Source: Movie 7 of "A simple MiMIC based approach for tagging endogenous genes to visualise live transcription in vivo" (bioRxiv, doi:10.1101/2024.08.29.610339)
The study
The authors make Drosophila stocks that let MS2 or PP7 RNA stem loops be inserted by crossing into genes carrying a MiMIC transposon, plus fluorescent coat protein lines, and test them by live imaging in embryos and later tissues.

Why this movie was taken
It tests the tools in dissected third-instar larval brain. 128 MS2 loops sit in the first coding intron of endogenous Dad; ptc-Gal4 drives UASp-2xMCP2xeGFP. Green is MCP-eGFP, which binds MS2 loops in RNA, so a site of active transcription should appear as a bright nuclear spot over unbound coat protein. Blue is probably the nuclear marker His2Av-eBFP carried on the UASp construct (the movie caption does not say). Single panel, spinning disk confocal, probably a projected z-stack. The paper images optic lobe and ventral nerve cord; which is shown here is not stated. The printed clock runs 00m00s to 06m44s over 48 frames, about 8.6 s apart if evenly spaced. Scale bar length is not given for the movie.

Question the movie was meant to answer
Can Dad transcription be followed live in larval brain cells, and where and how does any signal vary over time?

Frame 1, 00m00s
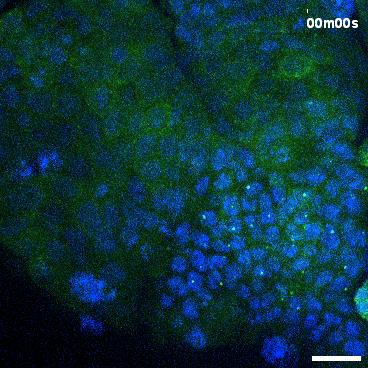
The larval brain packs neuroblasts, their progeny, maturing neurons and glia closely together, and this movie asks which of these cells are transcribing Dad. Dad encodes an inhibitory Smad that, in other fly tissues, is switched on by Dpp/BMP signalling and then dampens it, so its transcription is a readout of pathway activity as well as negative feedback. As polymerases cross the tagged first intron, each nascent RNA exposes MS2 loops that MCP-eGFP binds, concentrating coat protein at the gene. Because the loops are intronic, splicing and intron decay should clear the signal, so a spot should track recent synthesis rather than stored mRNA.

At the start, Dad is already active in a subset of cells: roughly two dozen compact MCP spots sit within a field of small, crowded nuclei, usually one per nucleus, at differing brightness. Many immediate neighbours have none, and the larger, fainter nuclei elsewhere show no clear spots. Too little coat protein is not the whole reason, because diffuse MCP around those silent nuclei is at least as strong as in the part of the cluster nearest the tissue edge, where spots are plain. Transcription therefore looks regional and patchy. A few spots fall between visible nuclei; these could be loci in dimmer or deeper nuclei, or coat-protein aggregates. One frame cannot distinguish steady transcription from bursts.

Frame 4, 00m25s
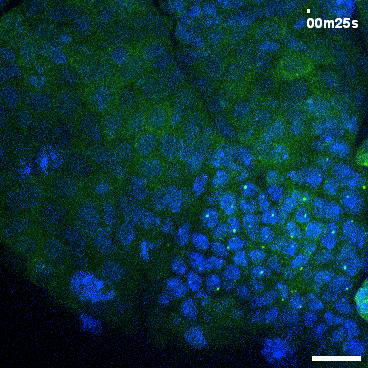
Over these 25 seconds Dad transcription mostly holds steady in the cells already expressing it. Most bright MCP spots can be followed frame to frame in the same nuclei, with brightness changes no larger than the flicker between frames. That persistence fits polymerases being spread along the gene, or repeatedly reloading it, so that bound RNA outlasts one sampling interval; stable coat-protein aggregates could persist too. One spot, in a nucleus at the edge of the crowded cluster, remains through 17 s and is not evident at 25 s. The locus may have released its RNA or left focus, and one frame cannot separate these.

One spot that seemed to lie between nuclei stays at the rim of a single nucleus as both shift slightly, making a peripheral locus plausible, although an adjacent aggregate remains possible. Outside the cluster, one cell's chromatin now appears as a compact, bright bar, perhaps a mitotic plate seen edge-on, or simply a nucleus coming into better focus.

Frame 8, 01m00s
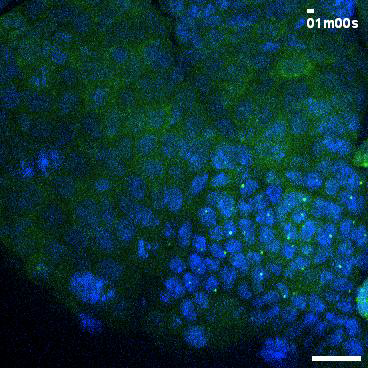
Dad transcription remains sustained in most expressing cells over these 35 seconds, while single loci change. Most bright MCP spots stay with the same nuclei as the tissue shifts slightly, and their brightness wavers without a shared rise or fall. Any bursts at those loci must therefore be longer than this window or overlap enough to keep RNA on the gene. No wave of activation spreads into silent neighbours.

The nucleus at the cluster's edge whose spot was not evident at 25 s shows one again from 34 s, at little more than half its starting brightness. On the far side, a barely visible spot at a nuclear rim becomes bright at 34 s and stays so, and a central nucleus loses its spot by 60 s. Polymerases may have been loaded or cleared at these alleles, though entry into or out of focus would look the same.

Away from the cluster, one cell's chromatin resolves from an irregular patch into two short parallel bars by 43 s, still present at 60 s, perhaps sister chromatids separating in anaphase. The compact bar noted earlier persists without splitting, consistent with a metaphase plate but not proof of one. Neither shows a clear Dad spot; chromatin condensation generally silences transcription, but these cells may never have expressed Dad.

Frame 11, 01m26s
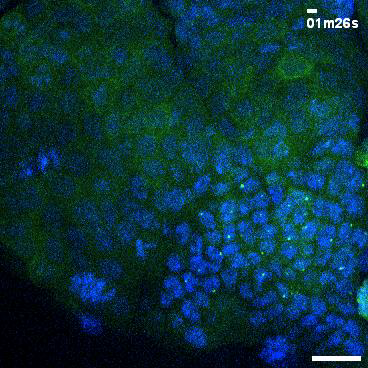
Most cells expressing Dad keep transcribing it, but individual loci are changing independently, as expected if each allele is loaded by its own chance initiation events under a shared BMP input. In fly embryos, BMP level sets how often target promoters fire rather than how fast polymerases load (PMC7527239). Most bright MCP spots stay with their nuclei. The far-side nucleus whose spot had become bright at 34 s still has it at 68 s but none at 77 or 86 s, while its outline and nearby spots persist. One or a few intronic RNAs may have been spliced off and released together after initiation paused, although a small shift in depth could also hide a locus at the nuclear rim. Conversely, a nucleus on the near side has a barely detectable spot at 60 s that is clear from 68 s onward, perhaps a weakly active locus being reloaded.

Outside the cluster, the putative anaphase chromatin blurs into a broader patch without the bars clearly moving apart, so my anaphase reading is now less secure: decondensation or defocus could explain this. The suspected metaphase plate remains unsplit, with a small side projection, possibly chromosomes not yet aligned.

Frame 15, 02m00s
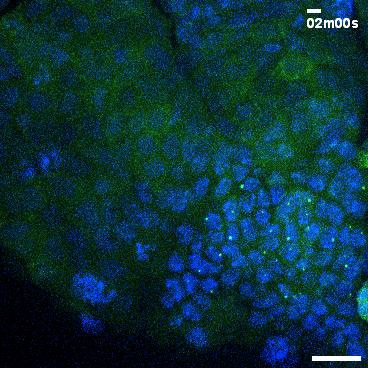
Dad transcription continues in the same cells, while a few loci drift in output independently. One nucleus on the near side of the cluster had a bright MCP spot at 86 s, and it fades to less than half by 120 s while the nucleus stays in view. A bright spot in an upper nucleus also fades. Over the same interval, faint spots in two or three nuclei deeper in the cluster become easier to see by about 103 s and persist. Neighbouring loci stay bright, so a general loss of focus or bleaching does not explain the mix, although small local depth shifts could contribute.

Slow change is expected: fly polymerases in embryos cover roughly 1.7 kb per minute (PMC8162642), and 128 loops span several kilobases, so each nascent RNA probably stays decorated for minutes unless its intron is spliced out early. Spots can therefore outlast pauses in initiation, and the abrupt losses I noted earlier more likely reflect focus or very few RNAs.

The suspected metaphase chromatin has become lumpier without splitting. That does not count against metaphase, because larval neuroblasts take about nine minutes from nuclear envelope breakdown to anaphase (PMC5155540). The supposed anaphase bars have still not separated, which weakens that reading.

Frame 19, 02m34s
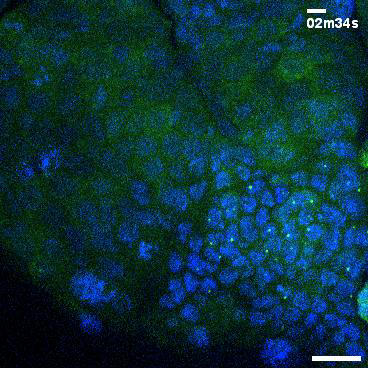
Dad remains active in the deeper part of the cluster, but signal thins toward the near side. About ten MCP sources lay there at 1m26s and about seven remain at 2m34s, with roughly half the summed brightness, while the rest of the cluster keeps about twenty. Some of those near-side nuclei stay in view as their spots fade, as expected if alleles stop loading polymerase, but others are displaced as the tissue warps, so the layer could partly be leaving focus.

On the far side, one nucleus's spot holds through 2m09s, halves at 2m17s and stays faint. One source at the cluster's edge appears between two frames at 2m26s, already more than half as bright as it will be at 2m34s or later in this interval, and lies between nuclei. A polymerase at embryonic speed would add only a few loops per frame, so such a jump points to a source moving into view, or several RNAs extending together, rather than one new transcript. A spot at the cluster's upper margin emerges more weakly, and a central one brightens.

The parallel chromatin bars still have not clearly separated nearly two minutes after I first noted them. Fly anaphase usually separates chromatids faster, so that reading is now unlikely. The lumpy chromatin elsewhere also remains unsplit, as metaphase would still allow.

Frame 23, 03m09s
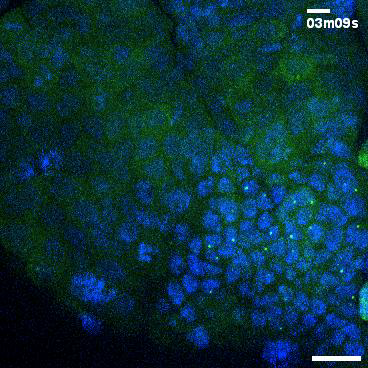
Dad transcription stays on in most of the expressing cells, and the few losses again strike single loci rather than the group. About a dozen MCP spots persist in the same nuclei from 2m34s to 3m09s. One at the cluster's edge is faint at 2m43s and gone by 2m52s, another deeper in the cluster is visible through 3m00s but not at 3m09s, and a third, beside a bright nucleus, weakens in the last frame. Those nuclei probably released their last tagged introns without replacement, but neighbouring nuclei also change outline, so local depth shifts could hide loci. Two faint spots become easier to see from 2m52s onward, too weak to call reactivation.

Two stable spots lie within one large, rounded, MCP-rich profile. If this is one nucleus, it may hold two separated active Dad copies, unlike the usual single spot from paired homologues; overlapping nuclei could look the same.

The putative mitotic chromatin still does not divide.

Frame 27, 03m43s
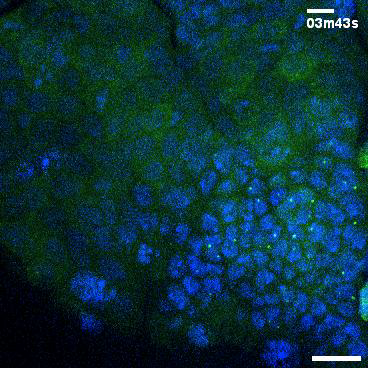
Dad transcription remains sustained across the expressing cells, with a few loci shifting independently. One locus, at the rim of a rounded nucleus deep in the cluster, dims slightly at 3m09s and is bright again from 3m17s through 3m43s, so its RNA output or its focus wavers without switching off. In an upper nucleus that carried a spot earlier, by contrast, none is visible from 3m17s to 3m43s although the nucleus itself stays in view, as expected if its last tagged introns were cleared without replacement. A faint spot between crowded nuclei strengthens by 3m35s and persists.

Meanwhile, a spot at the cluster's outer edge holds through 3m35s and is barely detectable at 3m43s, and one upper nucleus's bright spot gradually dims, perhaps as nascent introns are cleared faster than they are replaced. Most other spots remain, so a drop in BMP input shared by the whole cluster is unlikely; local depth shifts remain possible.

In the large MCP-rich profile, both spots persist but move slightly apart, and a smaller nucleus is visible within its outline. Overlapping nuclei now seem at least as likely as one nucleus with unpaired Dad copies.

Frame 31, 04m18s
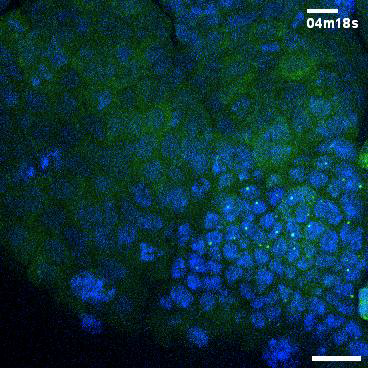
Individual Dad loci keep changing output independently, while active cells become fewer on the near side. In a central nucleus, an MCP spot is faint at 3m43s and strengthens steadily to 4m18s. This graded rise fits several polymerases exposing their loops in succession, as in a newly loaded burst, though a locus drifting into focus could also brighten gradually. In an upper nucleus whose spot had disappeared around 3m09s to 3m17s, one returns by 4m00s to 4m09s and persists, the clearest sign so far of a locus falling silent and firing again, since the nucleus stays in view throughout.

Near-side sources, about eight at 3m26s, are down to three to five, while the rest of the cluster keeps about twenty. Bleaching would affect both parts, so it is an unlikely cause; either transcription is falling locally or that layer is tilting out of focus.

In the large MCP-rich profile, the outer spot weakens while the inner one holds. The two sources therefore vary separately, as overlapping nuclei or unpaired Dad copies would.

A close pair of spots stays in a gap between visible nuclei. These may be coat-protein aggregates rather than transcription sites, although dim nuclei could hold them.

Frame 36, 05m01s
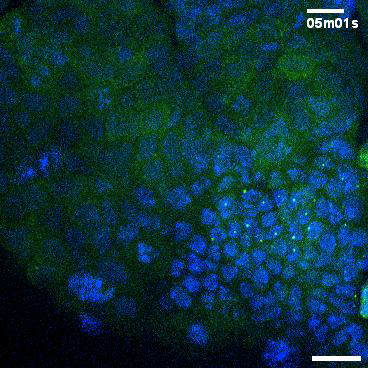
Dad transcription continues in the deeper part of the cluster, with loci still changing one at a time, but the near side has nearly fallen silent. Only one or two MCP sources remain there by 5m01s, against about twenty elsewhere, and two near-side nuclei lose theirs between 4m35s and 4m52s. Because the rest of the cluster is undiminished, bleaching or a drop in BMP input everywhere would not produce this; a local fall in transcription could, and so could that layer moving out of focus.

In one upper nucleus, an already faint spot strengthens at 4m26s to 4m35s and wanes again by 5m01s, and faint spots in two other nuclei strengthen by the end, probably as newly loaded polymerases expose their loops. Another upper spot, once bright, becomes weak by 5m01s.

One source at the cluster's upper margin becomes more intense while shifting from the rim of a nucleus into the adjoining gap by 4m52s. Its apparent nucleus may have moved relative to an overlying cell's active locus, or it may be a coat-protein aggregate; brightness alone therefore does not identify a transcription site. The close pair in another gap is reduced to one clear spot by 4m43s, so those sources need not share an origin.

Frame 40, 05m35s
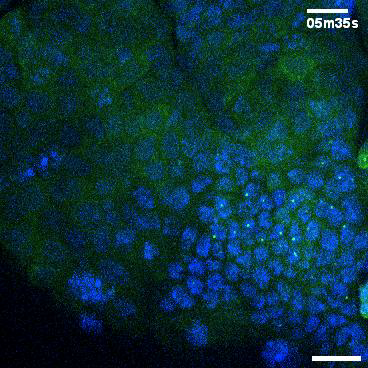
Dad transcription continues in most of the expressing cells, and single loci still rise and fall separately. One upper nucleus has an MCP spot at 5m01s that is faint at 5m09s and gone from 5m18s onward, probably because its last tagged introns were released without replacement, though a depth shift is possible. In the far part of the cluster, another nucleus gains a faint spot by 5m26s that is clearer at 5m35s, as expected if newly loaded polymerases are exposing their loops. Two further spots nearby are not evident at 5m35s, but one frame cannot establish that those loci shut off.

The intense source at the upper margin, earlier seen in a gap, again overlaps the edge of a nucleus from about 5m26s. Relative movement therefore explains its excursion, although an aggregate just above or beside that nucleus would do the same. Another source, lying between nuclei at the cluster's edge, brightens by 5m18s and stays bright; its nucleus remains unidentified, so I would not count it as a transcriptional gain.

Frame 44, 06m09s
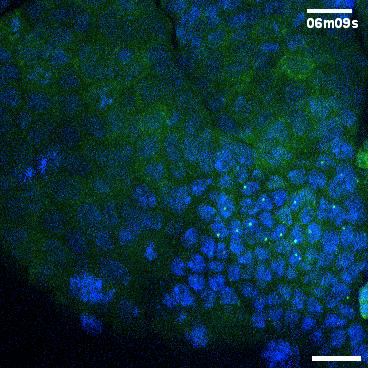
Dad transcription stays on in most cells still expressing it, while several loci change independently. One nucleus near the cluster's centre has an MCP spot that is weakest at 5m35s and about half as bright again by 5m52s to 6m09s, probably because more polymerases have exposed their loops. Nearby, a nucleus with no clear spot at 5m35s gains one by 5m44s that is only faint at 6m09s. This may be a short-lived gain in RNA, although slight depth movement could mimic it. A weak spot in a nucleus toward the tissue edge is lost after 5m35s and does not return.

One deep signal, elongated at 5m35s, resolves into two close spots by 6m01s, which draw apart to about a third of a nuclear width by 6m09s, one dimmer than the other. That distance is large for sister chromatids; loosely paired homologues, each carrying nascent Dad RNA, or overlapping cells fit better.

Outside the cluster, the lumpy chromatin that began as a bar loses its side projections and shrinks by about a quarter while staying as bright. A plate turning or sinking out of focus would do this, as would early pyknosis. A separate pair of ragged chromatin masses keeps the same spacing, so anaphase movement is still not shown.

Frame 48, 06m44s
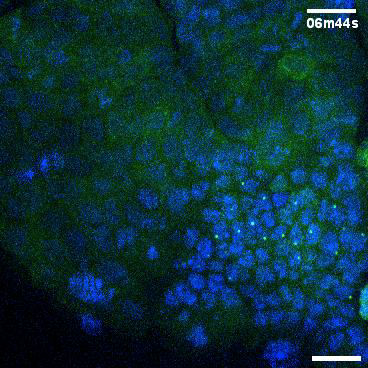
Dad transcription is still patchy at the end of the movie, sustained in the deeper part of the cluster and almost absent from the near side, with single loci changing on their own. At the rim of a rounded nucleus deep in the cluster, a spot visible at 6m09s brightens by about a third to 6m44s, probably because more RNAs expose their loops. On the near side, one spot is faint at first and clearer from 6m35s. Meanwhile, an upper nucleus's spot stays bright through 6m18s and drops sharply to a faint one at 6m27s, faster than slow clearance of many RNAs would predict, so a depth shift is at least as likely.

Of the deep double spot, one member is faint at 6m18s and gone by 6m27s, so it gives little support for separated Dad copies. The former chromatin bar ends as one compact, rounded body, without having divided.

Over nearly seven minutes, Dad activity does not spread as a wave. The near side falls from about ten sources to two, while the rest keeps its number as individual sources come and go; only about a third of the starting sources can be followed to the end. Allele-by-allele variation under steady input could explain the turnover, and local loss of input or of focus the near-side decline. BMP activity itself was not measured.

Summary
Dad encodes an inhibitory Smad that, in other fly tissues, is induced by Dpp/BMP signalling and restrains it. Here, nascent Dad RNAs carrying intronic MS2 loops gather MCP-eGFP at the gene, so a nuclear spot reports recent synthesis until the intron is removed.

At 0m00s, about two dozen spots mark a subset of cells in one cluster of small, crowded nuclei, usually one per nucleus. Many persist for minutes, as expected if long loop arrays stay decorated, but only about a third can be followed to the end. Individual loci change separately: a far-side spot halves at 2m17s and is gone by 2m52s, a central one strengthens from 3m43s to 4m43s, and an upper one fades around 3m09s and returns by about 4m00s. Polymerase loading probably varies allele by allele. Over this turnover runs a regional trend: on the near side, sources fall from about ten to one or two by 5m01s, while the rest of the cluster keeps about twenty. Activity does not spread into the surrounding larger, fainter nuclei. BMP activity was not measured.

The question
Partly answered. Dad transcription can probably be followed live in larval brain cells: spots stand above unbound coat protein within nuclei at 0m00s and remain detectable at 6m44s. In the study's follicle-cell movie, Dad spots also often sit at the nuclear rim and many recur in the same nuclei over tens of minutes, so the rim spots here are plausible loci. Activity is confined to some cells of the small-nucleus cluster, as the frames at 0m00s, 3m09s and 6m44s show. Over time the deeper part stays active while single loci gain or lose signal, and the near side goes nearly silent.

Bursting is not established. The recording is short, and the pattern of nuclei within the cluster changes much more than in neighbouring tissue, so its cells are moving, probably partly in depth. One-frame jumps in brightness are faster than a polymerase could add loops and probably reflect movement, or release of very few RNAs. The exceptions are graded changes in nuclei that stay in view. Some spots lie between visible nuclei and may be aggregates. Neither cell identity nor brain region is resolved.

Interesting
1. Cells with larger, fainter nuclei show diffuse MCP but no clear spots, whereas many smaller clustered nuclei have them. Coat protein around the silent nuclei is at least as strong as on the near side of the cluster, where spots were visible, so limiting MCP alone is an unlikely cause. Dad may depend on cell type or maturation. Lineage markers with pMad staining, plus Dad intron FISH, would test this.

2. One upper nucleus carries a Dad spot until about 3m00s, none from 3m17s to 3m43s, and a brighter one from about 4m00s, while its outline stays in view. This could be one allele falling silent for under a minute and firing again; in fly embryos BMP sets how often target promoters fire (PMC7527239). The spot could instead have left focus. My confidence is moderate to low. Longer imaging of deep stacks with a DNA label on the locus would decide.

3. A large MCP-rich profile holds two sources with opposite courses: the inner strengthens over the first two minutes and holds, while the outer fades to near background after 5m30s. They could be unpaired Dad copies, if both homologues are tagged, or loci in overlapping cells. My confidence is low. Membrane and lamin labels, DNA FISH and a known genotype would decide.

4. Outside the cluster, one cell's chromatin forms a bar by 0m25s, becomes lumpy, and from about 5m30s shrinks into a compact, rounded body without separating. Failure to divide in this time is not abnormal, since larval neuroblasts take about nine minutes from nuclear envelope breakdown to anaphase (PMC5155540). It could be metaphase seen from a changing angle, a mitotic arrest from dissection stress, or pyknosis. My confidence is low. Spindle and phospho-histone H3 markers, a death reporter and longer imaging would distinguish them.

